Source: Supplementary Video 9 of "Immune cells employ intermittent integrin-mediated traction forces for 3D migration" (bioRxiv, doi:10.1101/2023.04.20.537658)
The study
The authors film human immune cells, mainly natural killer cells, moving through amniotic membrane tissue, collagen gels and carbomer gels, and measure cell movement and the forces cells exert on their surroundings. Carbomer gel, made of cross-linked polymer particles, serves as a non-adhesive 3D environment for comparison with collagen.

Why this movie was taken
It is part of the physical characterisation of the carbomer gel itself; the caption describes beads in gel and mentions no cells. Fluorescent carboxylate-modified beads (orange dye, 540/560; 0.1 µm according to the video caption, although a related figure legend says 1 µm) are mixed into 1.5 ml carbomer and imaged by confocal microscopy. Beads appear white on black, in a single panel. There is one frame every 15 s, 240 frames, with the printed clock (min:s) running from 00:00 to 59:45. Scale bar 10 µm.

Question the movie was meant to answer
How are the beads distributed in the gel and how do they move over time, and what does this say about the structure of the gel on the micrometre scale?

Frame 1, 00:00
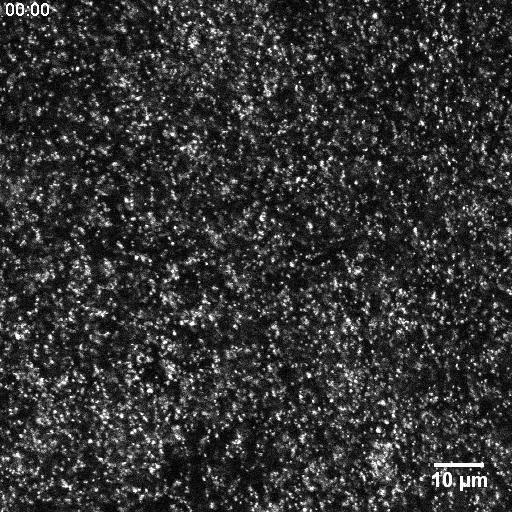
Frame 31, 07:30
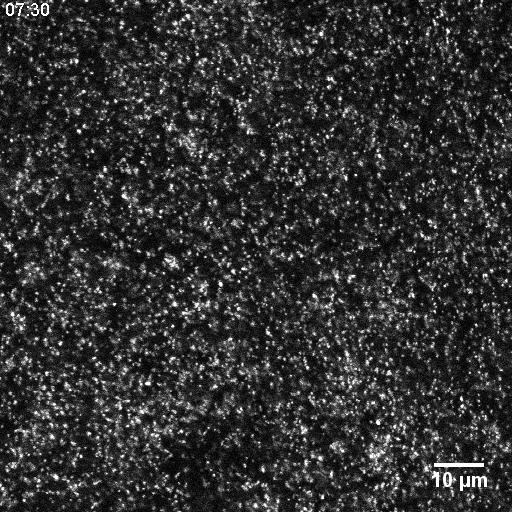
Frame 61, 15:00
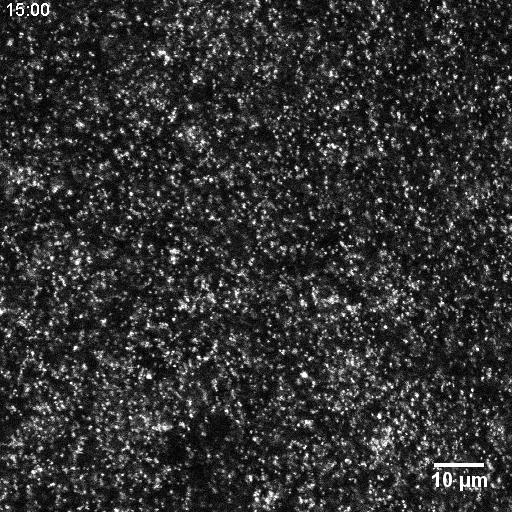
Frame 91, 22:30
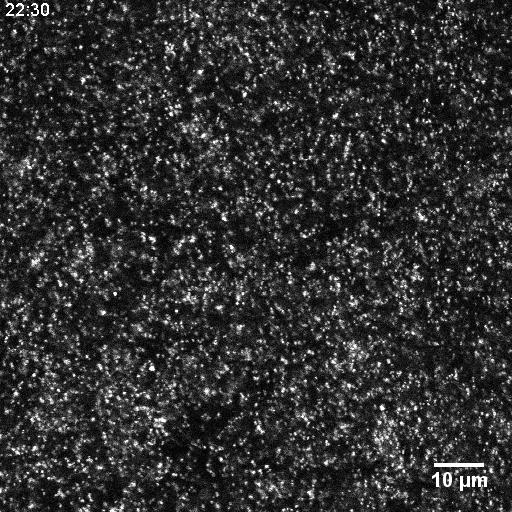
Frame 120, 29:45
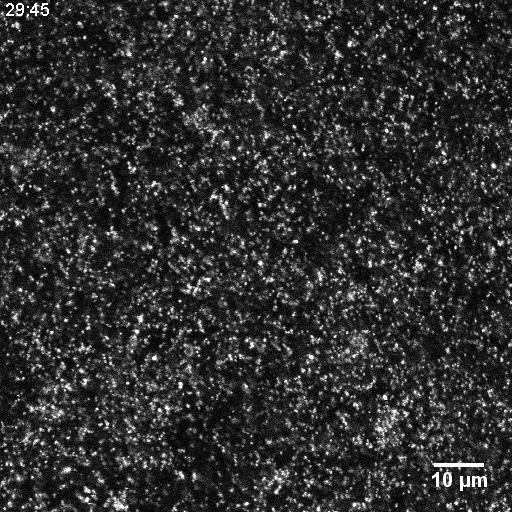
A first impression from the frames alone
Beads seem to split into held and fast-exchanging classes, with little sign of a slow class between. The notes re-find about three in ten spots after 75 s, nearly as many after 5 minutes and about a quarter after 15 minutes, while the others change at every 15 s frame. Such a plateau suggests a bimodal population; hindered diffusion with a broad range of mobilities should lose matches progressively. For nominally identical beads this implies two local environments (tight polymer or binding beside open fluid), two sizes, or two surface states. It also bears on how cells meet the gel: it may be locally open or locally blocking, with no single mesh size. The 15 s interval hides everything faster, and chance matches in this dense field limit precision.

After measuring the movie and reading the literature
Some beads in a gel stay put
In one soft polymer gel, about a fifth of the bright tiny beads kept the same place in the gel for minutes and many of them for up to half an hour, while most were replaced within 15 seconds and a smaller, real share changed slowly in between.

Limits first. The frame interval hides all motion faster than 15 s, there is one gel with two fields, and no second kind of bead. Why any bead is held cannot be tested here, and a continuous spread of mobilities is disfavoured, not excluded.

Beads mixed into carbomer were filmed to show how open the gel is. The first reader saw some spots found again after many minutes while the rest change at every frame, and inferred two classes with little between.

The persistent spots are real. The gel creeps about 32 px in the first field, unevenly. With this removed, 24% of the 600 brightest spots are re-found after 15 s beyond chance and 17.5% after 29 min; chance itself is 4%. Image correlation drops to 0.44 in one frame and then only to 0.35. Of 251 sites occupied in nearly all of the first 12 frames, 169 were still occupied in at least 80% of the last 20, 59 partly and 23 rarely. Steady time courses at the best sites look like held beads, not revisited pockets, though weaker sites could be either.

'Little sign of a slow class' does not hold as written. One fifth of the correlation surviving 15 s fades over minutes, over a wider area than a fixed spot. In the first field 2149 of 7800 spots have middle occupancy, more than the 1565 held ones; crowding alone can produce many of these, since simulated two-class beads do so too. The sparser second field has fewer (60 against 98 of 600, one frame). Strict two-class behaviour is excluded. Held plus free plus some slow beads comes close; single spreads of up to four decades fall too fast, but spreads of five to eight decades fit the curve. These imply impossibly fast beads, so I prefer held, fast and some slow, at 0.6.

Held and exchanging spots are equally bright, against clumps as a general cause. Sticking and tight voids remain equal candidates. The second field decays more, probably through focus drift.

The caption already says that beads diffuse and some become stuck at the edges of stiff inclusions. Fig. S10c maps summed brightness, not mobility; Fig. 7 and Fig. S6 show cells in carbomer. Carboxylated beads are known to explore and be caged in carbomer pores (PMC6502825), to be largely immobile in a Carbopol-based mucus (PMC12372352), and mobile/immobile mixtures are described as common in hydrogels (PMC11526431). What remains new is a number for this gel.

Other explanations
1. One continuous spread of mobilities. For: near-logarithmic decay (log rms 0.0029); lognormals of 5-8 decades fit the curve; 2149 of 7800 spots have middle occupancy. Against: spreads up to 4 decades lose too much; field 2 has few middle spots (60 of 600 against 98 held). About 0.2. A spread hidden below 15 s is not excluded.

2. Free beads revisiting fixed pockets. For: sites with 30-60% early occupancy stay at 0.31-0.33 for 30 min against chance 0.09; correlation 0.18 remains after masking sites with occupancy >=0.25. Against: steady best sites; a simulated two-state crowd leaves 0.15. About 0.12 as main cause; may add to the weaker sites.

3. Two sizes, clumps or surface states. Held and exchanging spots are equally bright (66.8/65.5; 39.0/40.7) and held share is flat across brightness in field 1 (0.22-0.25), against clumps in general. Against that: field 2 is not flat (0.13-0.22), and the brightest mean-image sites could be clumps. Surface states, binding and tight voids cannot be separated. 

4. Artefact (chance, camera pattern, repeats, registration): excluded as main cause; chance is 4%, the pattern moves 32 px with the gel, no repeats. Registration error may lower the plateau.

5. Focus drift: probably large in field 2; may produce part of the slow loss in field 1. About 0.08 as the whole slow part.

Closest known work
Nearest: PMC6502825 (opened), 200 nm carboxylated FluoSpheres in jammed Carbomer 980. Same material and bead chemistry; tracers move through inter-particle pores and their displacement plateaus at the smallest pore. No pinned share in the passages read.

PMC11526431 (opened): vesicles in collagen show 'strong bimodal behavior', described as similar to liposomes and polymer nanoparticles in various hydrogels. Same two-class idea, true trajectories; different gel and particles.

PMC12372352 (opened): 100 nm carboxylated polystyrene in artificial mucus based on Carbopol 974P, largely immobile (>90%). Same bead size, charge and polymer family; mucin added, far more restricted.

PMC10938137 and PMC9132384: title and opening only; vesicles in agarose, and carboxylate latex binding PEO.

Left as new: only numbers for this gel: a held share of about a fifth, persistence over 25-30 min, and a minor slow part.

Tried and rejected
Rigid drift correction: correlation seemed to fall from 0.47 to 0.27; block correction restored the plateau. Scale bar 31 px was wrong; 49 px. U-shaped occupancy as proof of two classes: dropped for field 1, because a broad lognormal simulation gives it too and middle spots outnumber held ones. 'Even 4 decades of spread fails, so no continuum': narrowed, since 5-8 decades fits the curve alone. x/y spot shape as a clue to motion during the scan: uninformative. Clustering of held sites: within chance in field 1, borderline in field 2. Held share against local brightness: weak (r 0.15, 0.27). Site loss in field 2 as bead release: not separable from focus drift. Simulation noise and bead density were assumed; field 2 density was not simulated for the broad spreads.

